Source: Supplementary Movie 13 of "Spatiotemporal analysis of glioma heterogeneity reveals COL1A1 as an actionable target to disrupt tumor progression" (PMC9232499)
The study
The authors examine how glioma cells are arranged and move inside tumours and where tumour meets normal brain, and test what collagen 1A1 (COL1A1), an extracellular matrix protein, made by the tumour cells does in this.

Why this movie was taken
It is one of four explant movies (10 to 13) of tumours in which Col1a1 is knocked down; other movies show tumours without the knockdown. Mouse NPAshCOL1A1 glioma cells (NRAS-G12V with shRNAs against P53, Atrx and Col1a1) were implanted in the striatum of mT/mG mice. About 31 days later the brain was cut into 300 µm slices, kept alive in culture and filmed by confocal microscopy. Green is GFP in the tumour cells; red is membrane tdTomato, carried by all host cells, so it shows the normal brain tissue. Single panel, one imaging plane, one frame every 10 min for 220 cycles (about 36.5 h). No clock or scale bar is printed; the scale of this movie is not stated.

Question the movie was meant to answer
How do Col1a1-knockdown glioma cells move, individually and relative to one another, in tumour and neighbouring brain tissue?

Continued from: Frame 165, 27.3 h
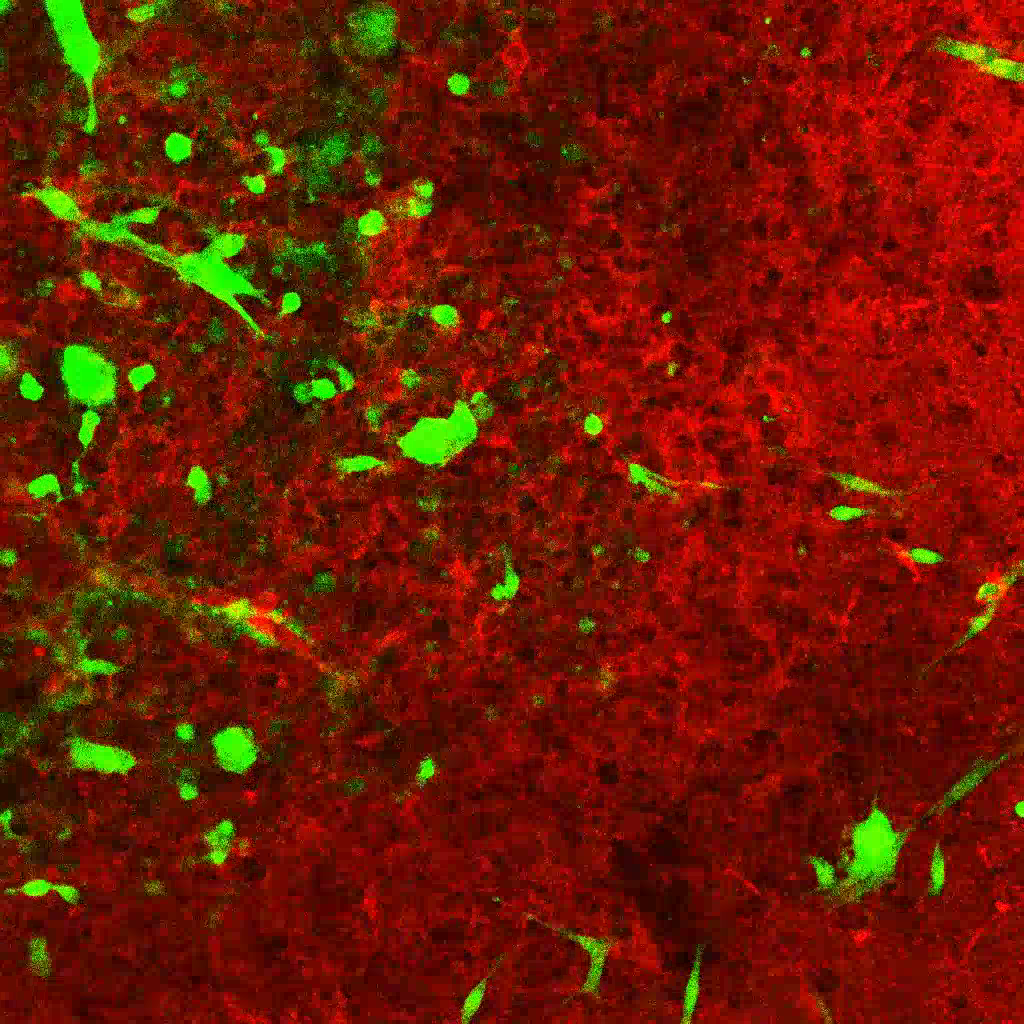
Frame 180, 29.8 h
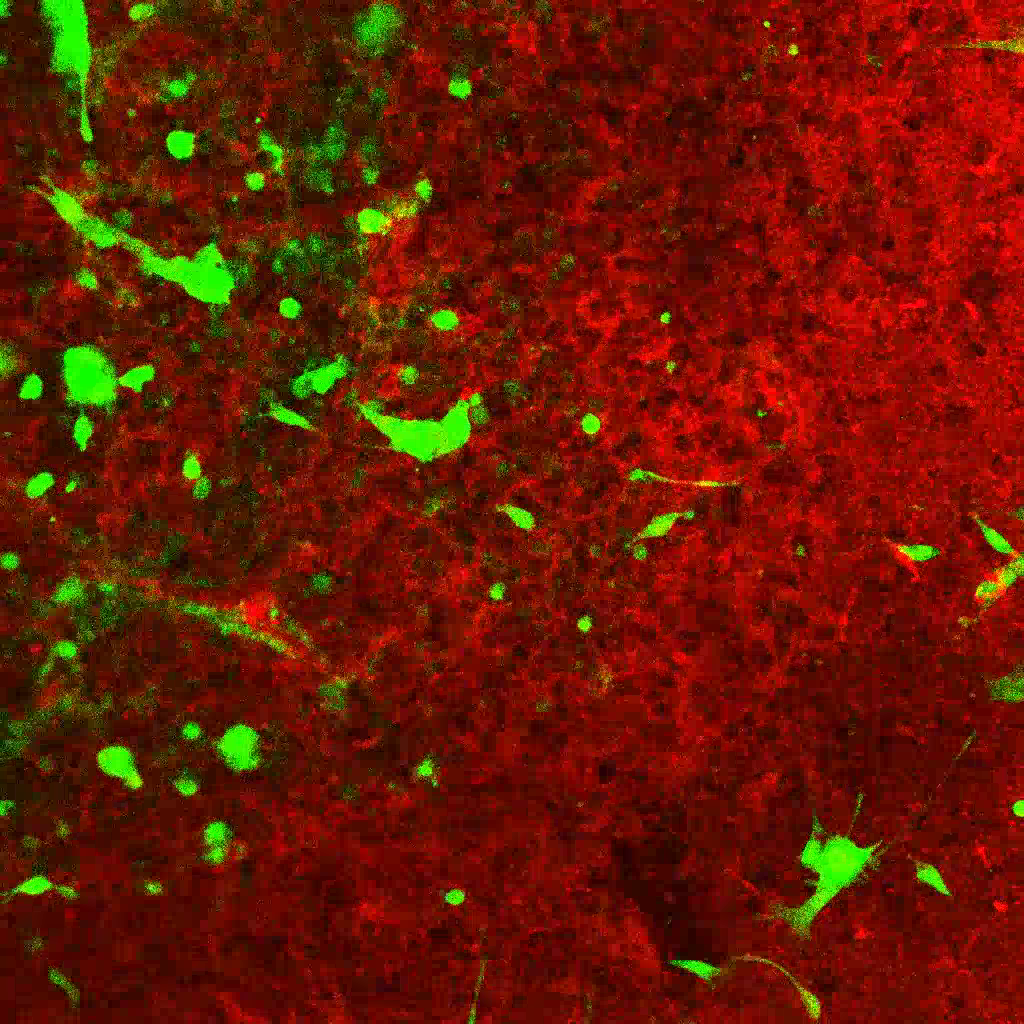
The glioma cells now part company in several places, and most of what separates keeps moving alone. The mid-field spindle moves on toward the tumour, rounding briefly near 28.2 h, while the large cell behind it extends a pointed arm the same way; this strengthens my two-cell reading. In sparse brain, a branched spindle releases a second body by 28.7 h, leaving a slender process on a tdTomato-bright strand. Neither parent cell rounded up first, as mitosis would require, so overlapping cells are likelier than division, though small pieces could be shed fragments.

The side-by-side spindles travel deeper together until about 28.7 h, but only one remains distinct, near the tdTomato-rimmed cell, at 29.8 h. Elsewhere, a branched cell polarizes and surges deeper after 29.3 h, while a small body from its far process goes the opposite way and rounds up.

The large sparse-brain cell goes the other way: the small body it had released merges back into its outline by about 28.5 h, and it then swings a broad foot toward the tumour. It may therefore be a tight group. The aligned pair abruptly withdraws its brain-facing prongs after 29.3 h, probably by adhesion release and contraction, while GFP signal again extends along the vessel.

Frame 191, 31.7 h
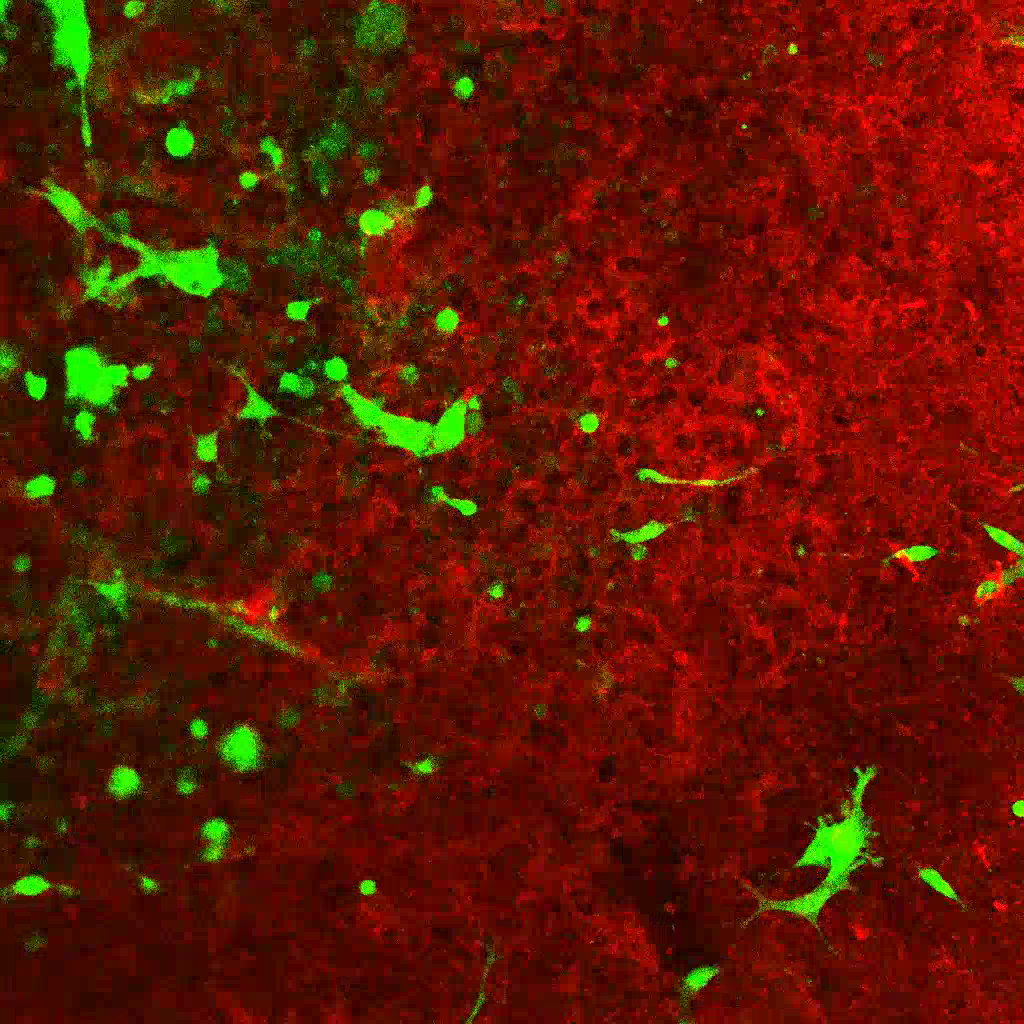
Several separate glioma cells head back toward the tumour in this interval, while nearby round cells hold position, so slice drift cannot explain it. A small mid-field spindle reaches out by 30.5 h, then brings up its body. In sparse brain, a round cell stretches and rounds up again further along by 31.0 h. They are far apart, so this is a similar heading without a stream, perhaps set by tissue tracks.

The mid-field spindle also moves tumourward, becoming triangular, but a fine thread still joins it to the large cell. I was therefore too quick to call it free; the thread could be a retraction fibre, a tumour microtube-like link or a remnant of division.

The aligned pair loses its simple alignment as a side arm forms by 31.3 h, or an incoming cell joins it. The large sparse-brain cell extends broad processes at opposite ends with its body nearly still, probably because opposing traction cancels out. At the vessel's tumour end, a GFP-positive body becomes more compact while contact persists.

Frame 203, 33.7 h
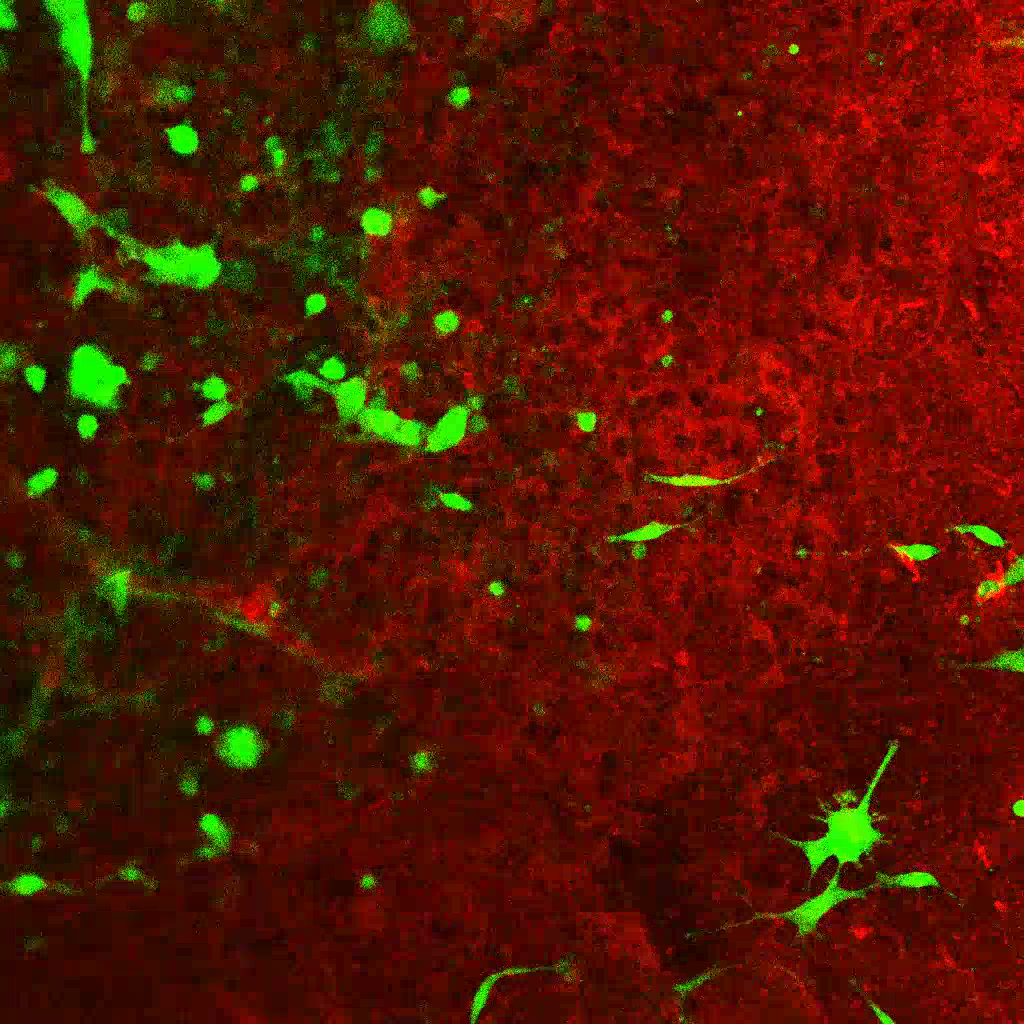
The glioma cells trade partners in this interval, and several bodies I had treated as single cells resolve into small groups. The mid-field spindle loses its thread to the large cell by about 32.7 h as a tumour-side neighbour stretches up to meet it. That neighbour also reaches a third cell below the bright clump, but the chain collapses by 33.0 h and the joined pair round up together, so contact again fails to become shared travel.

The large mid-field cell then develops constrictions and looks like several cells in a file, a short chain without common progress. In sparse brain, the large cell's foot becomes a second body held by thin bridges, so the opposing traction I inferred at 31.7 h was probably between two cells. The remaining body bristles with fine projections, probably filopodia or retraction fibres, and extends a long straight process away from its partner, while a nearby spindle contacts the foot.

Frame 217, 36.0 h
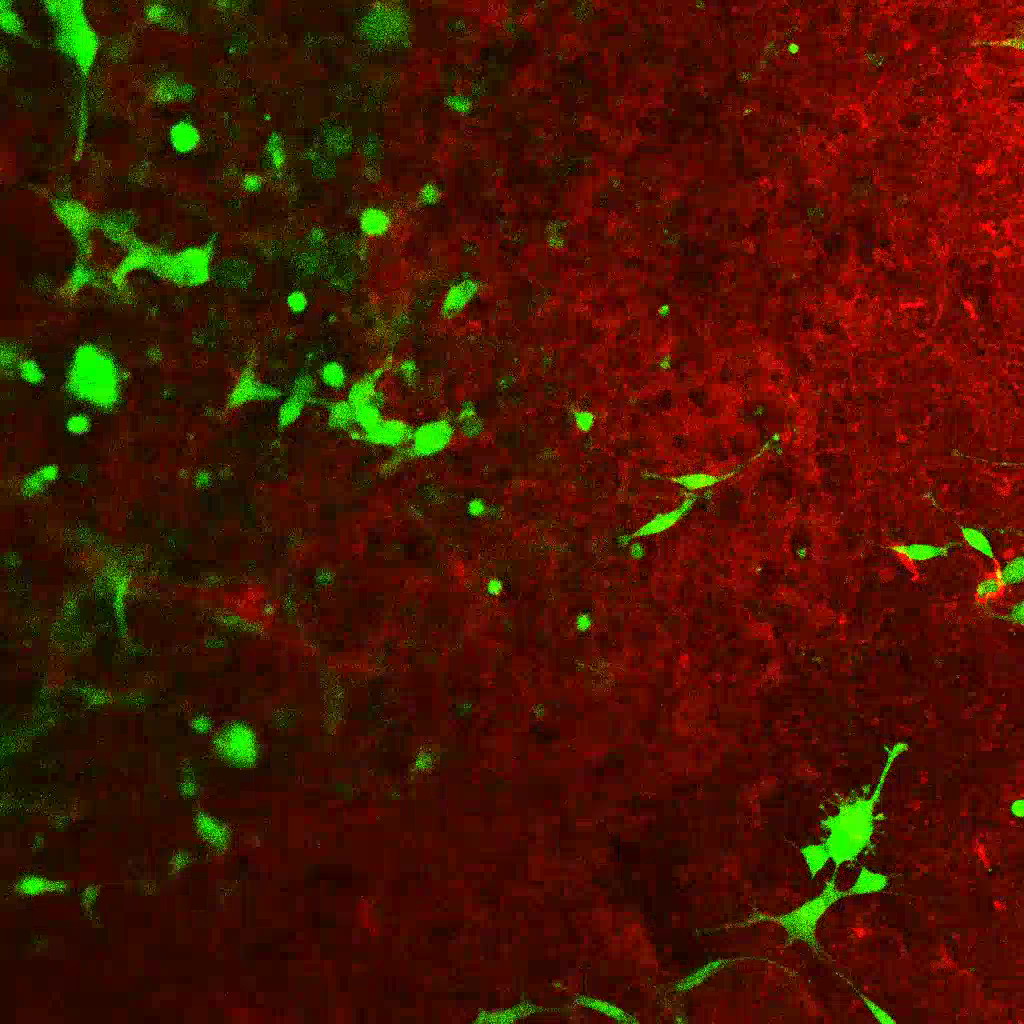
The glioma cells keep making partnerships that dissolve, now visibly ending in separation. The rounded tumour-side pair merges into one outline and moves toward the mid-field file, whose end cell reaches out and meets it by 34.8 h. By 36.0 h, two pointed bodies stand apart beside a compacted file. They are probably the original pair parting, though one could be the file's end cell. Adhesion again seems too short-lived to turn contact into shared travel.

Near the clump, cells thin out and link by processes around a small gap, remodelling with little displacement. A long-round cell beyond them stretches and moves deeper into brain, so its stillness was a pause. At the vessel, a cell seems to lose its wall-directed process and point away. However, tdTomato on the tumour side is now about half its level at 26.5 h, with a smaller loss in brain, and GFP there dims too; a focus shift or failing tissue could hide thin processes.

In sparse brain, a spindle compacts against the large cell's partner and two others touch at an angle. Along the field edge, elongated cells curve end to end, probably sharing a tissue track. After 36 h, motility persists, but alignment remains local and I see no broad stream.

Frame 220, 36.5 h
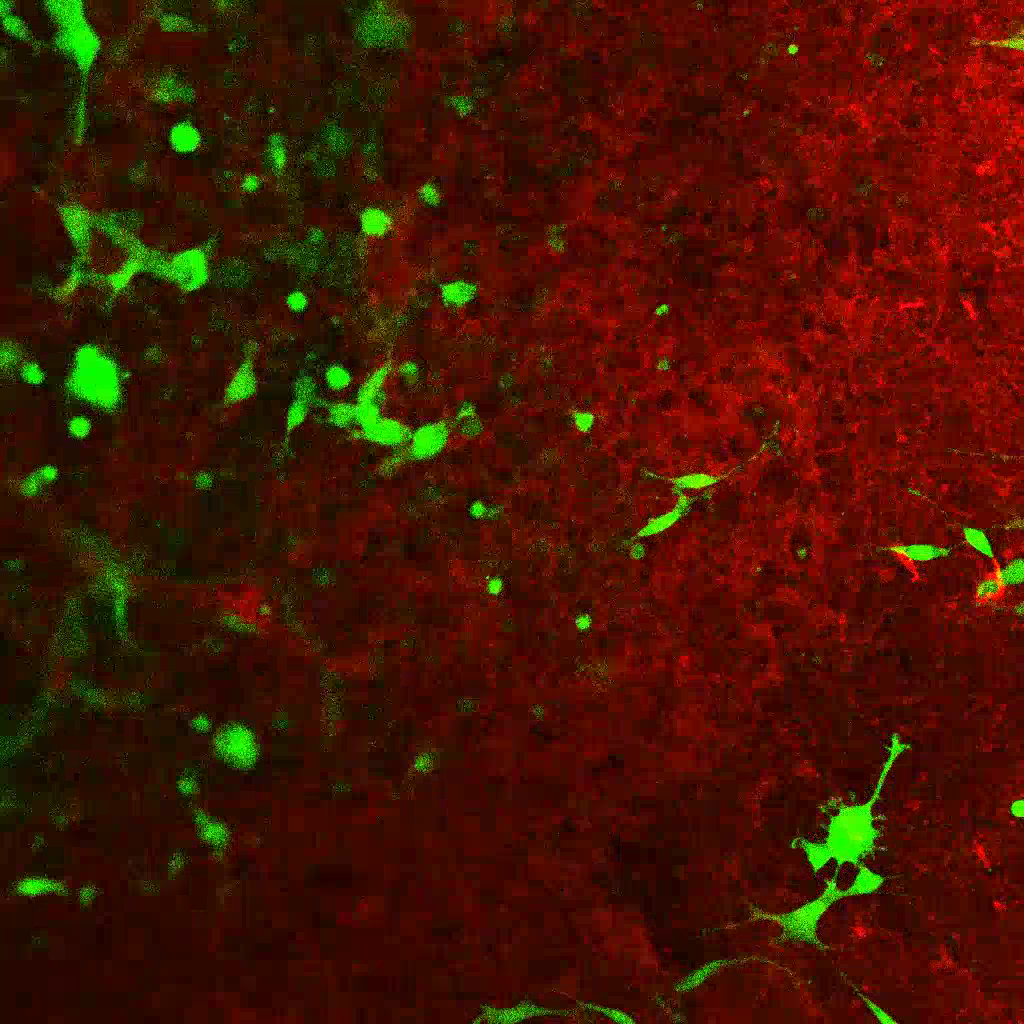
The separating glioma cells complete their parting, each repolarizing on its own axis. The pointed cell farther from the mid-field file pulls in the arm that faced its former partner by 36.3 h and becomes a spindle, probably through adhesion release and cortical contraction. Its partner sends a thin process away from the file, although faint contact with the file may remain. The file's cells stretch an arm back toward the clump's side of the tissue but do not advance together.

The cell that had stretched into brain shortens and rounds with little travel, another pause between protrusive bouts. In sparse brain, the large cell and its partner hardly change in this half hour: the partner's long side process and the bridges between them persist, and the two spindles touching at an angle stay together.

Over 36.5 h, these Col1a1-knockdown cells stayed motile but moved mostly singly, with reversals and local, temporary alignment. Attributing that to lost collagen requires the films without knockdown.

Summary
Col1a1-knockdown glioma cells infiltrate living striatum as a scattered population, crowded on the tumour side and sparse in normal brain (0.0 h). Motile cells extend a process, sometimes bring the body after it, then round up, pause or reverse; in gliomas generally, adhesion and actomyosin drive this cycle. By 11.8 h, contacts near the bright clump had formed and broken within hours. One aligned pair then lasted from about 16.5 h until its alignment broke up by 31.7 h, without recruiting a stream. Mid-field cells compacted (23.5 h), re-extended, exchanged partners (33–36 h) and ended as a file beside two separated cells (36.5 h). In sparse brain, the large cell repeatedly released smaller bodies, moved along the border between about 18.5 and 28.5 h, then acquired a broad foot that proved to be a bridged partner. Many round tumour-side cells stayed still throughout. Losing tumour-made collagen leaves motility intact here, while probably offering little to hold cells on a shared course, though the film cannot test that cause.

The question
The knockdown cells move mostly as individuals, intermittently and on differing headings, both on the tumour side and in brain. Over half-hour steps, well-separated moving cells share no heading on average (direction correlation near zero), and adjacent moving regions only a weak one (about 0.37, partly within single cells). Nearby cells converge (27.3 h), separate (29.8 h) or reverse (23.5 h); several distant cells headed tumourward near 31.7 h without forming a stream. Alignment stays confined to pairs, short files and a few edge cells (16.5, 36.0 and 36.5 h). The movie answers the descriptive question partly: no broad collective flow is visible, but one plane, 10-minute sampling, overlapping cells and a loss of signal after about 27 h, strongest on the tumour side, leave some identities and tracks uncertain. It cannot show that COL1A1 loss caused this behaviour. Films of unmodified tumours (Movies 7 and 8) show a packed mass with cells aligned along a sharp border, which this field lacks, but they are far denser, and another knockdown field (Movie 12) has a dense cluster; tracking must be matched for density.

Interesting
Host structures may both hold and guide glioma cells. One cell stays within a tdTomato-bright structure from about 14 h and another from about 19 h, both to the end, while a third stretches past the first by 27.3 h. The first strand shortened and ringed its cell within about three hours, so it may be a wrapping host cell rather than a capillary. Other glioma cells in mouse slices prefer vessels but move no faster on them (PMC6818150). Confidence is moderate for contact, low for guidance and for what the strands are. Endothelial, pericyte and microglial labelling in 3D, with integrin blockade, would test it.

Some very large bodies may be giant polyploid cells, plausible after p53 loss, or tight clusters. The large sparse-brain body favours a cluster: it released small bodies at about 1, 10 and 15 h, reabsorbed one by 28.5 h, and resolved into bridged partners (33.7–36.5 h). The bridges could be tumour microtubes, retraction fibres or division remnants. Confidence is low to moderate. Nuclear and multicolour membrane labels would separate these, and dye transfer would test whether bridges connect cytoplasm.

Motile cells coexist with round cells that hold position for hours, yet some round cells later stretch and travel. Many may be paused, others injured. Confidence is high for switching in some, low for the rest. Death, cell-cycle and myosin-activity reporters would distinguish these states.

